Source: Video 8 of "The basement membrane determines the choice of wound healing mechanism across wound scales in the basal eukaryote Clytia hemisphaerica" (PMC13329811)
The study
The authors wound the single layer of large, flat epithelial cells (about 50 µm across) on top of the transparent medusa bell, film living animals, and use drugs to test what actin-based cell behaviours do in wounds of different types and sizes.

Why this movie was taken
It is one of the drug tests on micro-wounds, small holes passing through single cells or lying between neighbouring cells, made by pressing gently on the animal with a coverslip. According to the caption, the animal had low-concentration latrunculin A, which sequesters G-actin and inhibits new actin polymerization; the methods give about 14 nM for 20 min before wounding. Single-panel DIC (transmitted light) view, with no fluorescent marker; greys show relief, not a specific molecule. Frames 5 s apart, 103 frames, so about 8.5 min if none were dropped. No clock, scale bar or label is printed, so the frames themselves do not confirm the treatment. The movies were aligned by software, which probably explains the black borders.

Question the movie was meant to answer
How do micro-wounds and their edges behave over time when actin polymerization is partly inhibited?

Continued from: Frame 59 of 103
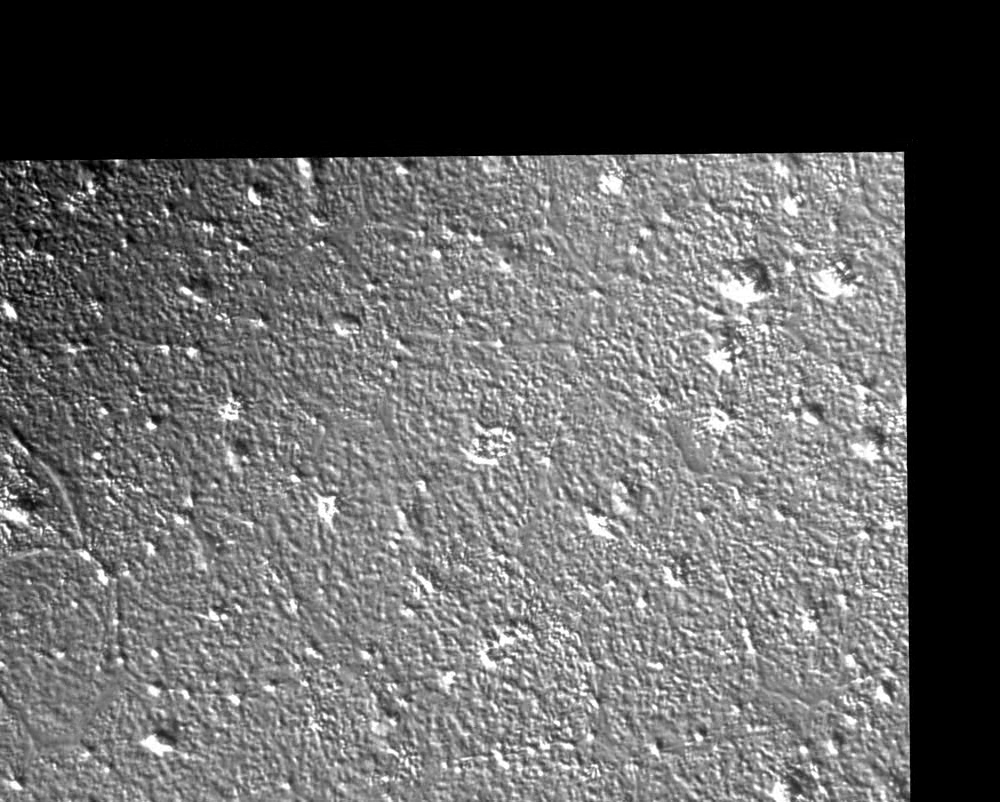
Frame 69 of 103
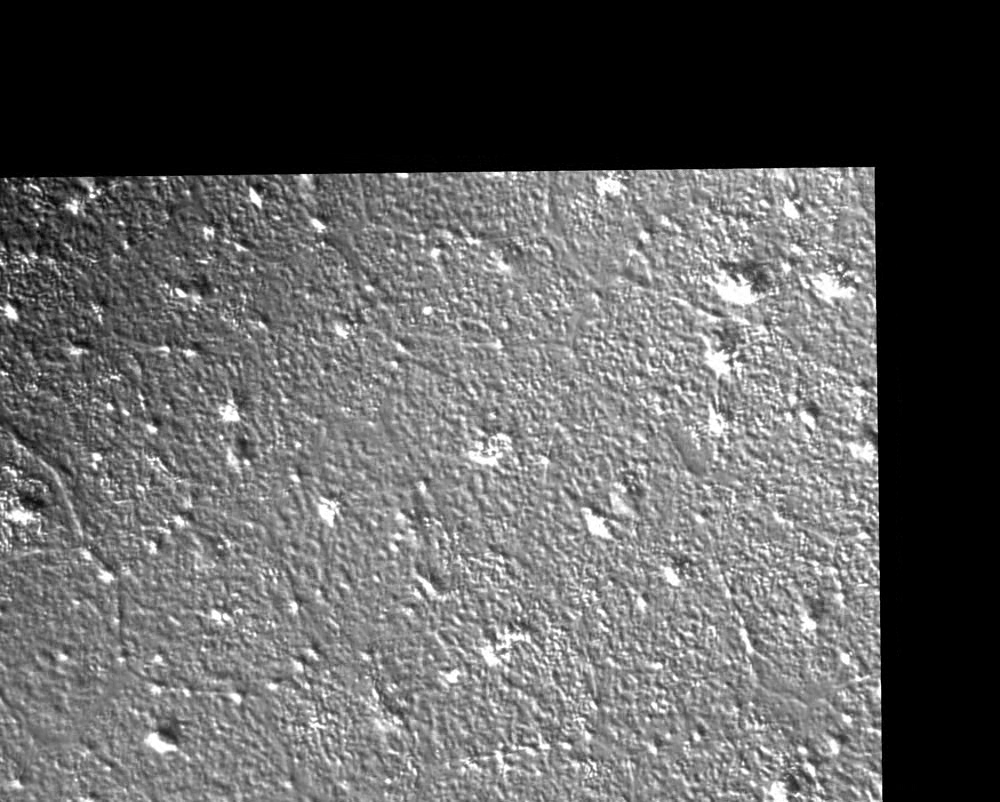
The cells pull more puckered sites to compact points over these 50 s, so closure nears its end despite the presumed actin block. The site beside the smooth patch loses most of its radial lines and becomes a narrow focus with a streak above it, and the angular ring left of centre loses its remaining dark sliver. Local contraction or final sealing of the rim would explain this, with the radial lines fading as tension relaxes. In earlier work on Clytia, puckers likewise relaxed after closure [PMC5735930].

The largest debris-filled wounds follow late. The central one condenses from an open ring toward a cluster, and the one below it collapses from a curved rim into a bent line of granules, so wounds with more debris or a wider opening take longer.

The sheet draws together by only about 0.4%, so compaction is slowing. Some lower-left borders fade while a line below the large granular bodies sharpens, perhaps a crease in the compacting sheet or a border entering focus. The smooth patch persists, and no clear gap reopens.

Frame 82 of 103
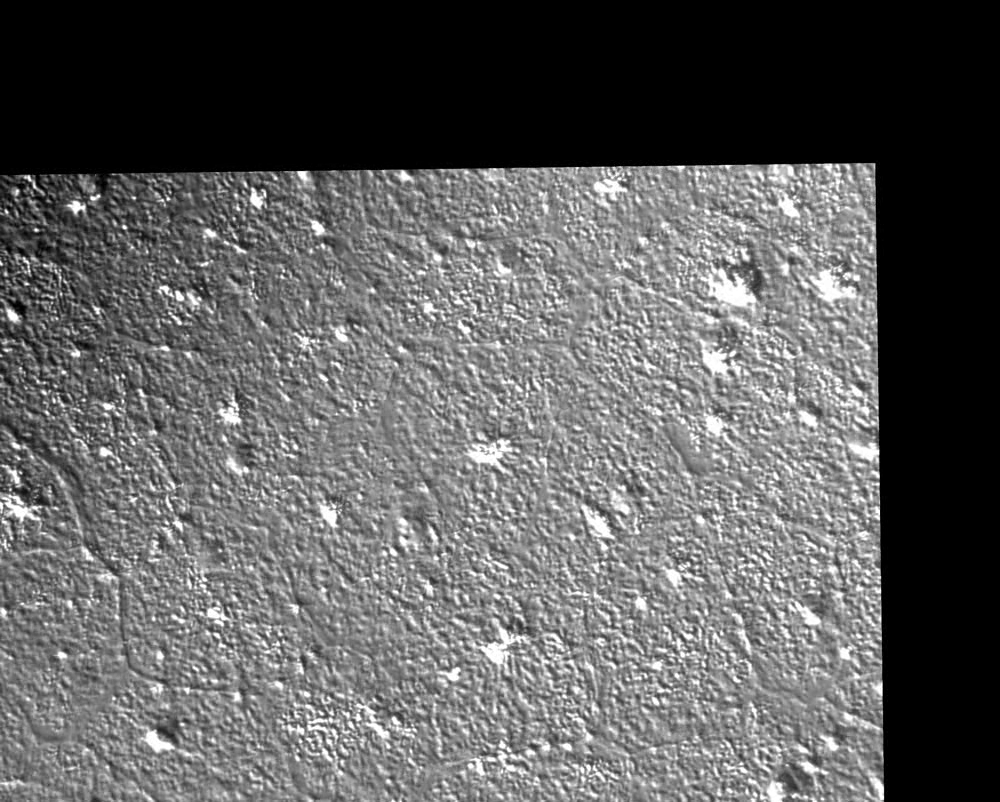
The epithelium finishes closing its largest debris-filled wounds over these 65 s and holds its seal, with no former gap reopening. The granular site near the centre loses the last dark spaces between its granules, and the one below it draws in from a bent line, so both end as compact, star-like foci. Contraction of their rims has apparently gathered the debris to one point, as in the untreated companion movie, where it is extruded; release from the surface cannot be seen here. The site beside the smooth patch loses its last streak and becomes a small point.

Cell borders now read as continuous seams: the lower-left border extends as an unbroken line around its corner, several of its beads fade, and a border near the lowest edge emerges. Neighbours may be rebuilding flush junctions, but sharper granules elsewhere suggest that focus also contributes.

Widely spaced landmarks approach by less than about 0.5%, so the earlier compaction has nearly stopped. The contacts thus remain closed without obvious ongoing shrinkage. The smooth patch still does not close, so it is probably not an ordinary micro-wound.

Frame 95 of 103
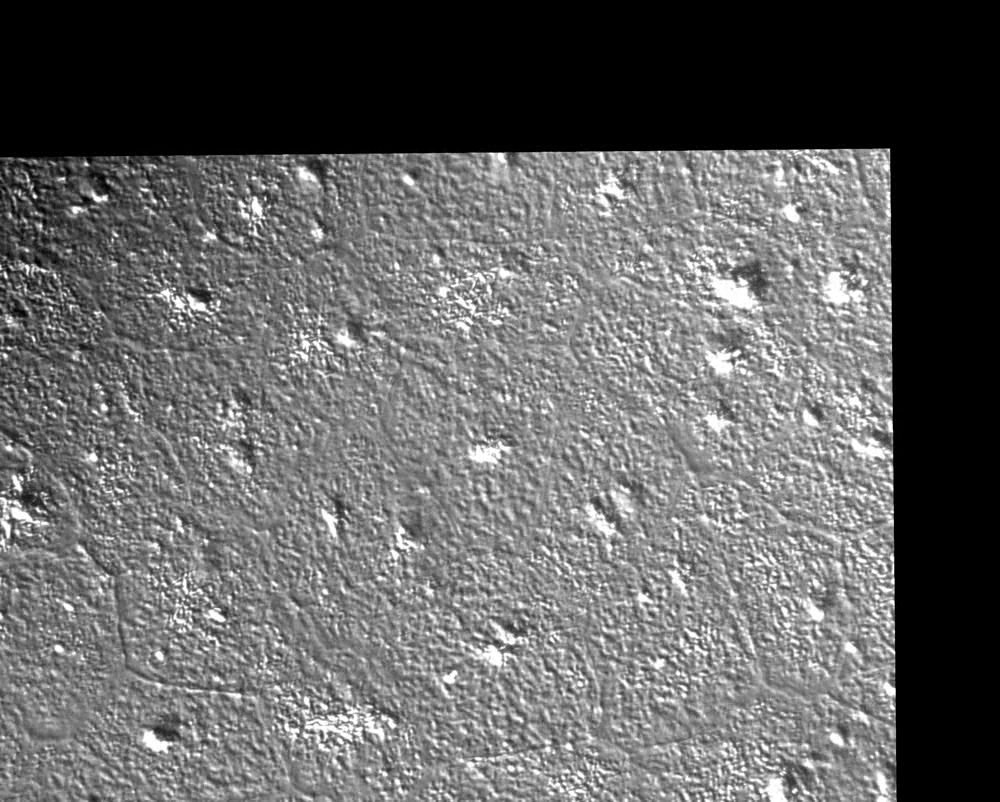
The epithelium stays sealed over these 65 s: none of the former micro-wounds reopens, and neighbours remain joined despite the presumed partial actin block. The beaded border near the lowest edge becomes a finer line, and the one toward the lower right reads as an almost continuous seam, so junctions may still be smoothing. The smooth patch on the right loses a little contrast but keeps much the same outline, as expected of a stable thin part of a cell rather than a wound.

Granular clusters emerge gradually in areas that looked plain, several beside low mounds that are probably nuclei, while the thick arched border at the left fades. Similar clusters mark nearly every cell in the high-latrunculin companion movie, so these are probably organelles around nuclei entering focus or regrouping, not new wounds. The central debris focus stays compact, but one farther left loosens into speckle, perhaps by a focus shift or because its rim relaxes after closure. Widely spaced landmarks move by less than about 1%, without a uniform inward trend, so sheet compaction has essentially ended.

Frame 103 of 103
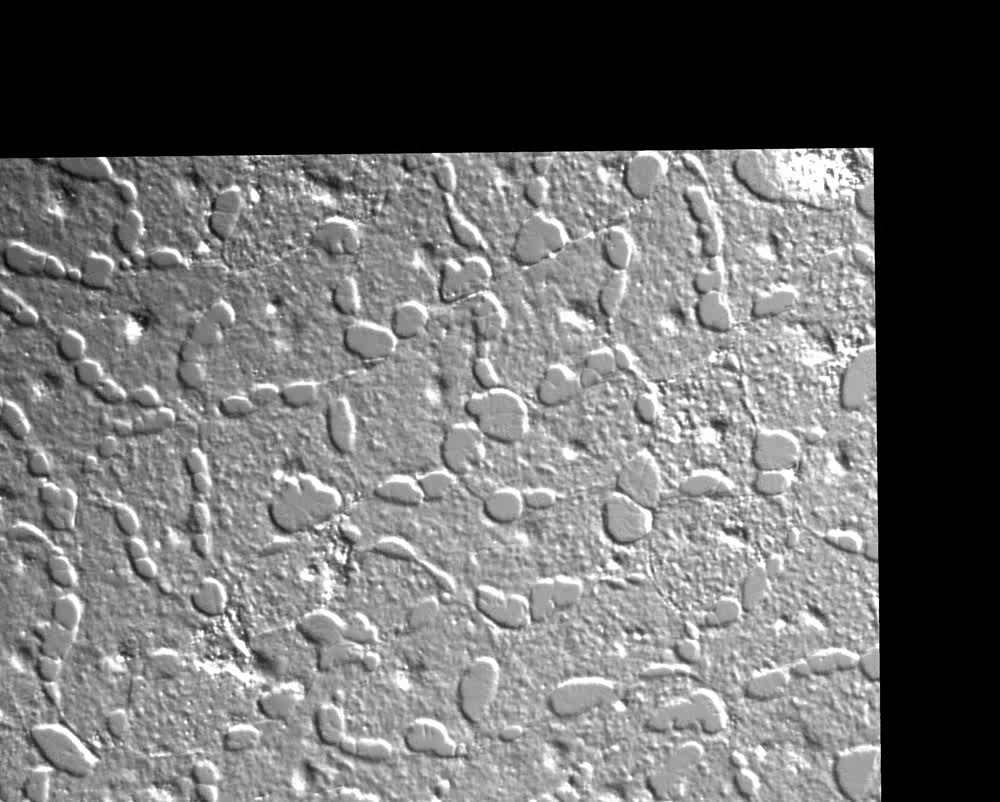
The repaired epithelium holds its seal for about 35 s. Cell borders, granular clusters and the smooth patch on the right stay essentially in place, with no former gap creeping open. Then, within a single 5 s step, the tissue in view is riddled with smooth, sharp-edged gaps, many in beaded chains along polygonal cell outlines and joined by fine border lines.

Such gaps look like fresh micro-wounds, where neighbours have parted at their junctions but kept bridges between them. Slow failure of actin-weakened contacts is unlikely: no widening precedes the change, and neither the borders nor the granular clusters of the previous tissue can be matched to the new ones. The likeliest explanations are a cut to another field or time, or the animal being pressed again and shifting; one frame cannot decide. This last frame therefore should not count as drug-induced reopening, and it leaves the earlier evidence for closure under presumed partial actin inhibition intact.

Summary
The bell is covered by a single flat cell layer that restores continuity over exposed matrix. At time 0 it carries two kinds of micro-wound: clean gaps, many in chains along cell borders, and larger granule-filled ovals that match debris-filled wounds within cells in an untreated companion movie. Clean gaps shrink steadily from the start. By 90 s most small ones have closed and the larger ones have narrowed, some staying angular; by about 150 s nearly all are gone. The debris-filled wounds contract throughout but more slowly, to about half their width by 180 s, and condense to compact, puckered foci between about 240 and 400 s. The seal then holds to about 505 s. Across frames 1 to 69 the sheet draws together by 7 to 10% in length, most of it in the first 3 min. At 510 s an unmatched tissue view full of fresh-looking gaps appears in one step, probably a cut or renewed pressing.

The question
Under the stated partial inhibition, micro-wounds close rather than stall or expand. Small clean gaps finish first and debris-filled wounds last (compare frames 1, 19, 37 and 82). They stay shut until just before the last frame. Frame 103 is not evidence of drug-induced reopening, because no widening leads into it.

The companion movies help. Untreated clean gaps mostly close within about 2 min, so closure here is at most modestly slower, although wound sizes differ. Untreated gaps show broad inner steps of lamellipodia; here the gap floors stay largely plain, as with cytochalasin B, where the authors report ring contraction without lamellipodia. At high latrunculin, holes are still open after 10 min. The best reading is that crawling is reduced while actin-dependent rim contraction still closes the wounds. Actin, myosin and thin protrusions are not resolved, so this rests on shape and comparison, with one movie per condition.

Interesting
First, the sheet loses about 16% of its area by frame 69, about twice my rough estimate of all the wound area, debris-filled ovals included (6 to 8%). Untreated and cytochalasin B sheets compact by 18 to 25%, but the high-latrunculin sheet hardly changes, so compaction probably needs actin rather than being pure elastic rebound. That animal may have been filmed after recoil had ended. Tracking beads in the mesoglea alongside cell edges, from the moment of pressing and across doses, would test this.

Second, debris-filled wounds take longer than clean gaps, and here they become compact at about 240 to 400 s, against roughly 150 to 250 s in the untreated companion movie. Partial actin loss might slow the gathering of debris more than closure of clean gaps. The delay is seen in one animal, and its cause is a guess. Matched wound sizes and a membrane marker would test it.

Third, gaps form beaded chains with surviving bridges, and chains thin into seams. Spaced strong adhesions might survive pressing and guide neighbours back together. The pattern is clear; the guiding role is a guess. Imaging junction proteins during pressing, then cutting selected bridges with a laser, would test it.

